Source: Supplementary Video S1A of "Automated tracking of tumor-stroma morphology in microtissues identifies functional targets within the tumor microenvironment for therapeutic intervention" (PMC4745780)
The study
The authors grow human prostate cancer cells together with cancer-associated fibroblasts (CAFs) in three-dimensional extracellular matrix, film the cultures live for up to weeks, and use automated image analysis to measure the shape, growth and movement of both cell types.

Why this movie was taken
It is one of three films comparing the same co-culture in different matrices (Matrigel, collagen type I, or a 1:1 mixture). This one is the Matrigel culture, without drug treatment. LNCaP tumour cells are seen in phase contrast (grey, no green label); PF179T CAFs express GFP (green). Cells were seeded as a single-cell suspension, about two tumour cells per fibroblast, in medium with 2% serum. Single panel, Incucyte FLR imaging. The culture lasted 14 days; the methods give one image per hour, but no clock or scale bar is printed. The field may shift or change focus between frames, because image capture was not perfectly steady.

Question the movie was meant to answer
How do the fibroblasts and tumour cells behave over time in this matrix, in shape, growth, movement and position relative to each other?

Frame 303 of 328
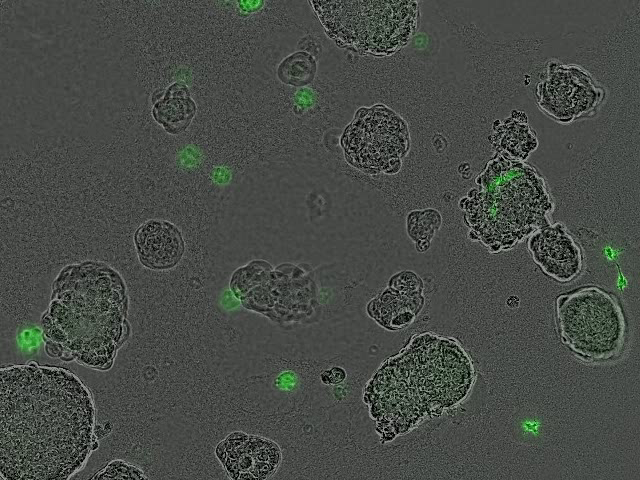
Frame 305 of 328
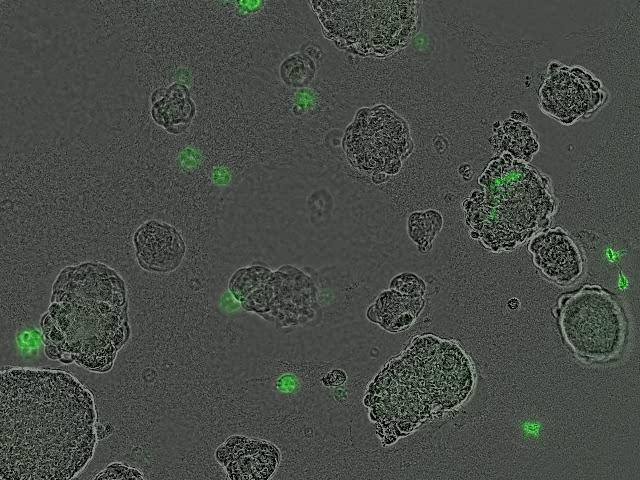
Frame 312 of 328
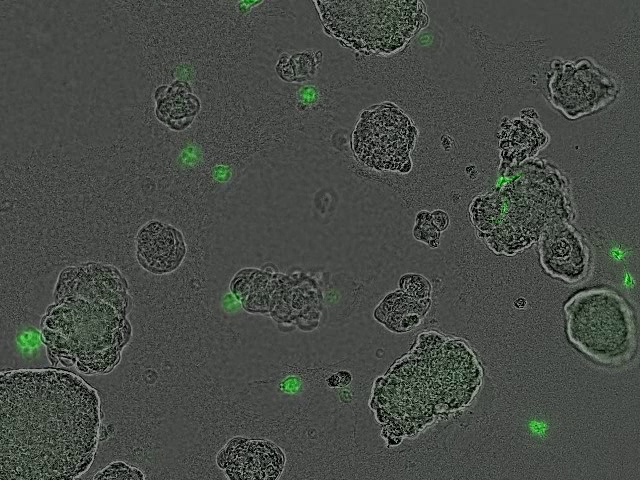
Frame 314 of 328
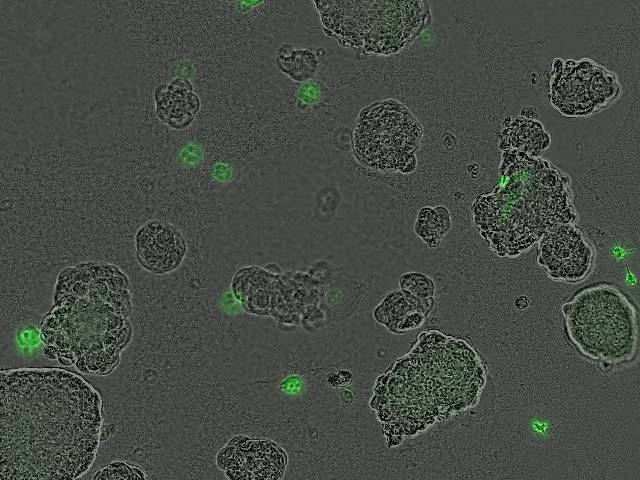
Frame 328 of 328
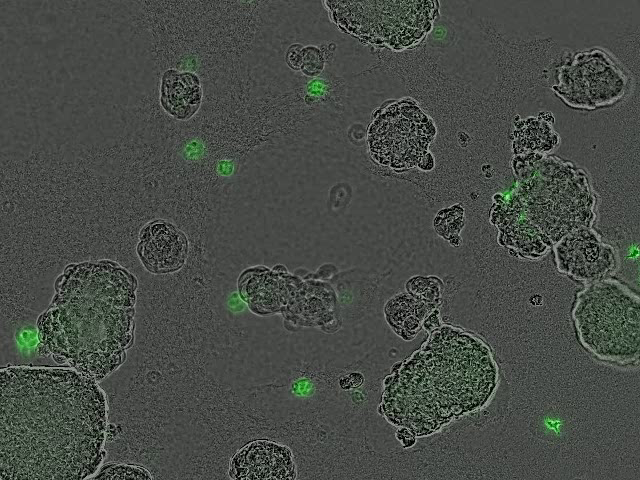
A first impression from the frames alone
Fine linear texture appears in Matrigel around a CAF that never becomes a spindle. Seen: faint streaks and fibrous texture become visible around this CAF from about 290-299 and lines extend on both sides by 309-328, including toward the small tumour body. They were not apparent around it at 225-263. The CAF remains rounded and lobed. Inference: a non-elongated CAF may still align gel or deposit fibrils such as fibronectin or collagen; very thin GFP-poor protrusions are another option. The contrast is weak and changed over the movie, so image processing or focus could contribute.

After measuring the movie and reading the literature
Faint late gel line beside one round fibroblast
Near the end of a two-week Matrigel culture a faint dark line appears in the gel beside one fibroblast that stays round (1 of 11 fibroblast-like spots that could be scored), and although the gel there had been stretched, the film cannot show whether stretching, a thin cell extension or changing image contrast made the line.

Fibroblasts in Matrigel alone stay round in this study, and the paper describes matrix pulling in collagen-containing gels. The first reader saw fine lines appear round one such cell late in the film.

One line is real at the end. It leaves the CAF's left pole, is visible in single frames from about 300 and moves with the cell. Its contrast is 1.7-2.3 grey levels until 259, 3.1-3.7 in 260-299 and 6.5-7.9 after. In a like-for-like test at frame 325 this CAF scores 7.68; 0 of 250 gel points and 0 of 10 other scorable GFP blobs reach that. The same test speaks against it at frame 305, where 28% of gel points score as high and two other blobs score higher, and shows nothing at 255. An earlier comparison of CAFs failed on this very cell and is withdrawn. Streaks on the right were judged by eye only, and faint ones can already be seen at 258-263, so 'not apparent before 290' is only partly right. The cell itself stays round (aspect 1.04-1.20).

What made the line is untested. Gel to the left moved away from the CAF in 255-291, at 12 of 12 trackable points in one region (13-47%), before the main rise in contrast. Near the CAF, texture aligns with the measured stretch at 325 (cos2d 0.75, n = 15 overlapping points) but weakly at 305 (0.22). Elsewhere the rule is weak: alignment about 0.18, and stretch does not predict oriented texture (r 0.09 and -0.03). The main stretch direction near the CAF is also 40-60 deg off the line, and similar strains are common in the field. Matrigel's nearly linear mechanics give no strong reason to expect alignment. A strained strand is still the leading reading, at about 45%. Pulling by the CAF cannot be told from passive carriage: CAF and tumour body keep their distance (45 to 48.5 px).

Two rivals remain open. A GFP-poor protrusion fits the origin at a small projection; GFP along the line equals background (2.08 vs 2.04). Improved visibility fits the fall of local texture at about 294 as a texture-poor area arrived. Fibril deposition has no direct support.

The paper's text and the figures opened do not mention the line. Matrix orientation by cells is known in collagen (PMC3972096). What is left as new is one faint line beside one round CAF, with no second Matrigel film to repeat it. Membrane and fibronectin labels, beads and contractility inhibition would decide.

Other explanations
1. Thin GFP-poor protrusion, about 20%. For: the line starts at a small projection; the paper reports small filopodia-like structures in all matrices. Against: no GFP above offsets, though compression limits sensitivity.
2. Older line or gel structure made visible, about 20%. For: texture above-left drops at about 294, just before the contrast step; field contrast and texture change; faint streaks above-right already at 258-263; at 305 the line is within the null. Against: absolute contrast of the left line rises about fourfold.
3. Deposited fibronectin or collagen, about 10%. For: late onset. Against: no direct evidence; not seen at 10 other scorable blobs.
4. Codec or chance alignment of texture, about 5%. Against: texture moves with the gel and shows no 8-pixel pattern; line persists over 300-328 in single frames.

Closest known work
Nearest: PMC3972096 (opened, passages): MCF10A epithelial cells align collagen fibres; added Matrigel impairs it. Same: cell-driven matrix orientation in time-lapse. Differs: epithelial cells, collagen fibres, measured alignment.
PMC4745780 (source, opened): CAFs pull collagen-containing matrix and remain round in Matrigel; no gel lines reported there.
PMC7612859 (opened, passages): Matrigel rheology nearly linear, without striking plasticity; bears on mechanism only.
PMC6342997 (search abstract only): cancer cells on elongate fibroblast protrusions in collagen.
Left as new: at most one faint line beside one rounded CAF in Matrigel alone. Title and abstract searches (7 queries) found no such report.

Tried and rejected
Rigid whole-field averaging: streaks may be smeared by unequal drift. Rim rule for texture-poor areas: coherence slightly higher at rims (0.153 vs 0.117 at 325) but not consistently parallel (0.16, -0.06, 0.16). CAF comparison in a check: failed its positive, withdrawn and replaced by a check. Null with an unmasked round body: redone. Track of gel above the CAF converged on the cell: dropped. Stretch as a general predictor of oriented texture: weak or absent. A check failed with an error.

